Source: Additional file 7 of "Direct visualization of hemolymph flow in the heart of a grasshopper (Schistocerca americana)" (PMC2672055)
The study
The authors inject bubbles into the abdomen of live adult-sized male grasshoppers (1.3–1.7 g) as tracers and film them by synchrotron x-ray phase-contrast imaging (25 keV), to see hemolymph (insect blood) move inside an opaque body.

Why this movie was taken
It is one of two sequences chosen to follow a single bubble near the heart. It shows the 6th abdominal segment in side view, dorsal up, anterior (head) to the right. There is no dye or fluorescence: the image is a grey-scale projection through the whole depth, so structures overlap. Round outlines can be injected bubbles (about 10–150 µm); air-filled tracheae and air sacs also give contrast. The diagonal line in the lower left corner is a margin of the Kapton holding tube. The body could make small movements. Field about 1.3 × 0.9 mm; recorded at 30 frames per second. The printed clock runs from 16:41:59 to 16:42:03; many file frames are duplicates, so playback may be slowed or repeated (unsure).

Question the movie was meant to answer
What paths do bubbles take in and around the heart in this segment?

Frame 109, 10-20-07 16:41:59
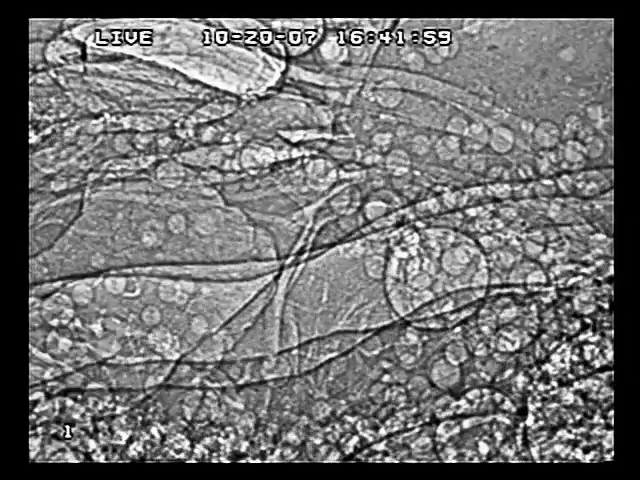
The grasshopper's open circulation is caught here at one instant, with bubbles already spread through the dorsal abdomen, so the frame gives a starting layout but no beat phase or flow direction. In insects generally, the heart is a muscular tube beneath the dorsal cuticle. As it relaxes, helped by elastic suspension and alary muscles, hemolymph enters from the surrounding sinus through valved ostia; contraction then drives it along the vessel, often headward, though many insects reverse flow. Hemolymph carries nutrients, hormones and hemocytes, while the tracheae deliver most of the oxygen.

In this segment, the slender oblique tubes are probably air-filled tracheae crossing the heart region, and the bright elongated body posterior and dorsal is probably an air space. The long paired dark edges running along the body could be tracheal walls too, or membranes bounding a hemolymph channel. The coarse ventral texture may be fat body or other viscera, with overlapping air. Many round outlines about 50 µm wide fit injected bubbles; the largest, roughly 0.2 mm, exceeds the stated bubble range and could be an air sac. Because depth is collapsed, the heart wall cannot be assigned confidently, nor any bubble placed inside it.

The authors title the sequence a possible ostium entrance. The test is whether a bubble passes through an ostium, travels along the vessel or stays in the sinus. Bubbles that oscillate with their neighbours would suggest tissue movement rather than transport.

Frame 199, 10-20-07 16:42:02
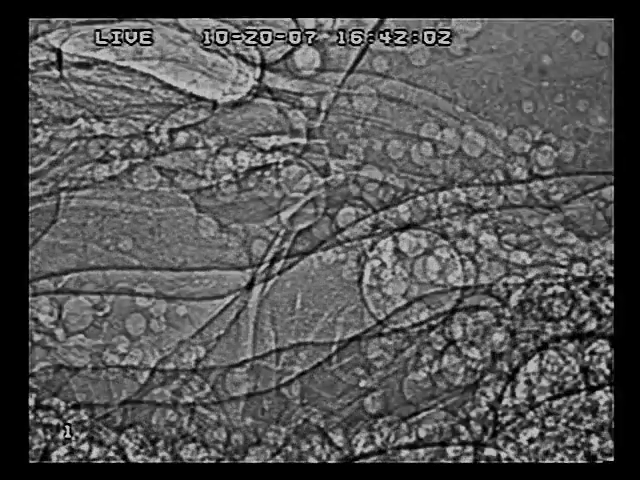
The dorsal organs are rocking back and forth along the body axis, while some bubbles move independently in the hemolymph. The tracheae, the dorsal air space and the chain of bubbles beside it shift together headward, then tailward by roughly 0.15 mm, headward again, and now partly tailward, a cycle of about 2 s. Such a broad, shared movement at 0.5 Hz is more likely abdominal pumping for ventilation than heartbeat, reported at 0.9-2 Hz in this genus (PMC10036482).

A second change rides on it. Behind the oblique tracheae, the space between the long paired edges opens and closes between about 20 and 60 µm, springing open near 42:00.0, 42:01.0, 42:02.0 and 42:02.5. This could be pulsed filling of a hemolymph channel, perhaps driven by the heart, or layers sliding in projection.

The chain keeps its spacing and the 0.2 mm outline follows the tracheae, so both are probably held by tissue. A bubble about 70 µm wide instead runs tailward across that outline from 42:00.4, outpacing the tissue. Just after 42:02, as the paired edges spring apart and all the tissues dip about 15 µm bellyward within 0.1 s, an 80 µm bubble appears at the dorsal headward edge and glides headward out of view at about 0.6 mm/s. Hemolymph is therefore moving there independently of the organs, probably in or beside the heart. Where that bubble came from is not visible, so passage through an ostium is only possible.

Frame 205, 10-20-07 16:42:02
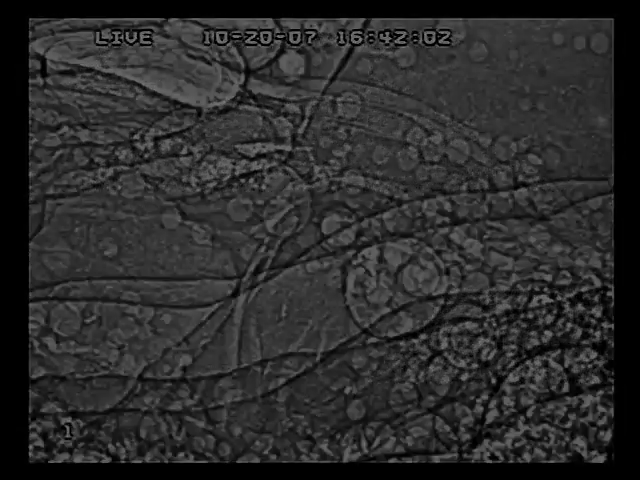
The abdomen continues its tailward stroke. The tracheae, the air space, the bubble chain and the 0.2 mm outline all shift about 35 µm toward the tail in 0.2 s, and 15-20 µm toward the belly. The dorsal, central and ventral structures move by nearly the same amount, so the organs are sliding as a block with little measurable deformation. This fits ventilatory pumping, though a small contribution from the heart cannot be excluded.

The small bubble beside the oblique tracheae rides tailward with them, so it is probably lodged or in nearly still fluid. Another bubble, about 55 µm wide, becomes distinct dorsal and tailward of it, where none was clear before. It then keeps pace with the tissue. Hemolymph may have carried it there briefly, or it may have come out from behind overlapping structures; its route is not seen.

At the dorsal headward edge, one bubble about 45 µm wide shifts headward while the organs go tailward, so fluid there probably moves separately from them. Nothing shows whether this is the heart or the surrounding sinus. The dimming is a fade in the edited film, not a change in the animal.

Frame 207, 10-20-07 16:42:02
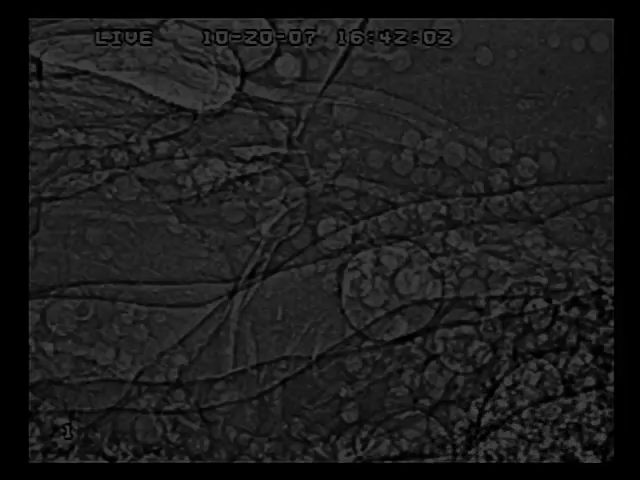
The abdomen is still finishing its tailward stroke. The crossing tracheae, the dorsal air space, the bubble chain and the 0.2 mm outline move only about 10 µm further tailward and slightly ventrally, a speed near 0.13 mm/s against about 0.17 mm/s in the previous step. The stroke is slowing and may be nearing its turning point. The chain keeps its spacing and the bubble beside the oblique tracheae still moves with them, so local hemolymph there is probably nearly still relative to tissue. Behind the tracheae, the paired edges draw together by about 10 µm, so the space between them may be emptying, or the layers may be sliding past each other.

A few bubbles near the dorsal headward edge stay almost in place, and one shifts about 10 µm headward against the stroke. They probably lie in a different layer from the moving viscera, or in fluid moving separately.

A round outline about 70 µm wide is now distinct among the headward ventral viscera. It could be a bubble carried in by hemolymph, but the coarse texture there has also lessened as the picture fades and may simply have unmasked it. No bubble can be traced through an ostium or along the heart.

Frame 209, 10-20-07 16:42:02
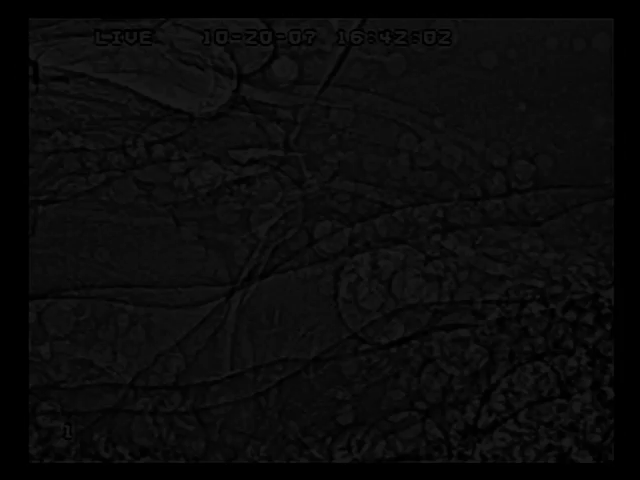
The abdomen appears to be creeping through the last part of its tailward, bellyward stroke, at about 0.1 mm/s with no reversal yet. The 0.2 mm outline and the bubble chain shift only about 5-10 µm tailward, and the organs also sink about 6 µm toward the belly. The chain still keeps its spacing and the large outline its size, so these structures are still being carried by the tissue, probably by ventilatory pumping. The paired edges behind the tracheae close by a few micrometres more, but this alone does not identify a heart-wall beat.

Among the small bubbles near the dorsal headward edge, most hold position, while one again shifts about 10 µm headward. That repeat, in the same bubble and direction while the organs go the other way, strengthens the case for slow hemolymph flow there, at roughly 0.15-0.2 mm/s. A separately moving layer remains possible.

The 70 µm outline among the headward ventral viscera is blurred again as the coarse texture returns, favouring unmasking over arrival with hemolymph. No bubble can be followed into or along the heart.

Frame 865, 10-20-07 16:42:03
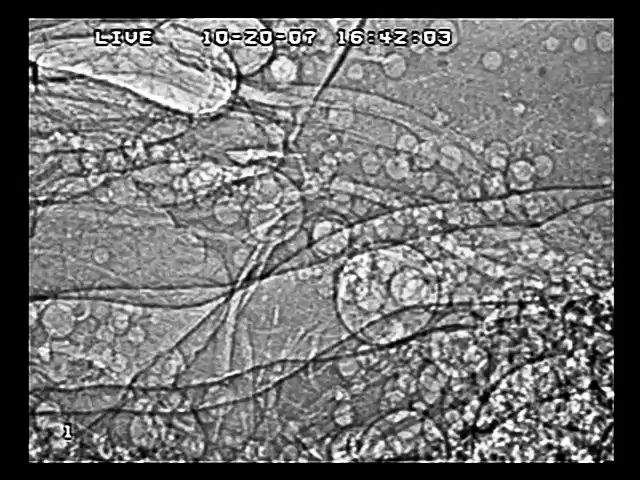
One bubble now has a possible route from the visceral side to the heart. The same seconds are replayed, the last time slowed about threefold, with this bubble marked by the authors. From 42:00.4 to 42:01.2 it runs tailward past the 0.2 mm outline, about 0.24 mm more than the tissue beneath it, and rises slightly. As the organs return headward it mostly rides with them, creeping dorsally until it lies among bubbles between the long paired edges. Just after 42:02 it leaps dorsally and headward, about 0.4 mm in 0.1 s, then glides headward beneath the back at about 0.6 mm/s.

The leap coincides with the paired edges springing apart behind the tracheae and the tissues dipping bellyward. A relaxing heart drawing hemolymph through an ostium would fit, but neither wall nor valve is seen. Identity also rests on one gap: the main jump, about 0.25 mm, falls between two successive video frames, no outline shows at the mid-leap marker in the unmarked version, and other fast outlines lie nearby. The 80 µm bubble that emerges could have come along the vessel.

By 16:42:03 the abdomen is almost at rest, near the tailward limit of the earlier stroke. The bubble beside the oblique tracheae keeps its place with them. At the dorsal headward edge one bubble has kept drifting headward, about 60 µm over the last 0.3 s against the tailward organs, which supports slow local flow there.

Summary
The grasshopper's hemolymph bathes the organs directly, moved by the dorsal heart and by pressure from abdominal pumping, while tracheae carry most of the oxygen. The film shows about four seconds of life three times: plain, with one bubble marked, and slowed about threefold. The organs rock tailward and headward by about 0.15 mm in a cycle near 2 s, probably ventilation. They end at 16:42:03 almost at rest, about 0.1 mm tailward and 40 µm ventral of where they began.

A faster change rides on this. Behind the oblique tracheae, the space between the long paired edges varies between about 20 and 60 µm, springing open at irregular intervals of 0.5 to 1.1 s. It may reflect heart-driven filling of a hemolymph channel, though no heart wall is identified. The bubble chain and the 0.2 mm outline travel with tissue; other bubbles do not. The dimming is a fade in the film.

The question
The movie shows one candidate path. The marked bubble, about 70 µm wide, runs tailward past the 0.2 mm outline from 42:00.4 to 42:01.2, gaining about 0.24 mm on the tissue. It then rides headward with the organs, creeping dorsally among bubbles between the paired edges. Just after 42:02 it leaps dorsally and headward, about 0.4 mm in 0.1 s, and glides headward beneath the back at about 0.6 mm/s until it leaves the field. The authors title this a possible ostium entrance, and the sequence of slow approach, sudden jump and headward travel fits one.

It is not proof. No ostium or wall is visible, depth is collapsed, and the main jump falls between two successive video frames. The unmarked mid-leap frame shows no outline where the marker lies, and other fast outlines lie nearby, so the bubble that emerges may not be the same one. Bubbles elsewhere either ride with tissue or drift; one at the dorsal headward edge moves headward at about 0.2 mm/s while the organs go tailward. Faster recording of one marked bubble might settle identity.

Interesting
1. The paired edges change spacing faster than the organs rock, and the headward stretch often narrows as the posterior stretch widens. Hemolymph could be shunted along a channel bounded by membranes, or two layers could be sliding in projection. Confidence is moderate in the pulsation and low in its cause. A simultaneous heart recording would test it; rigid tracheal walls would predict no such change.

2. The leap just after 42:02 coincides with the posterior edges springing apart and with all tissues dipping about 15 µm toward the belly. Suction by a relaxing heart could link them, or an abdominal movement could squeeze hemolymph dorsally. Confidence is low from one event; many leaps aligned to heart and abdominal pressure traces would separate these.

3. The 0.2 mm outline keeps its size while smaller bubbles overlap it, and the marked bubble passes across it freely. So at least that bubble is probably in front of or behind it, favouring an air sac or a separate large bubble over a cluster. Confidence is low to moderate; tomography, or imaging before injection, would test this.

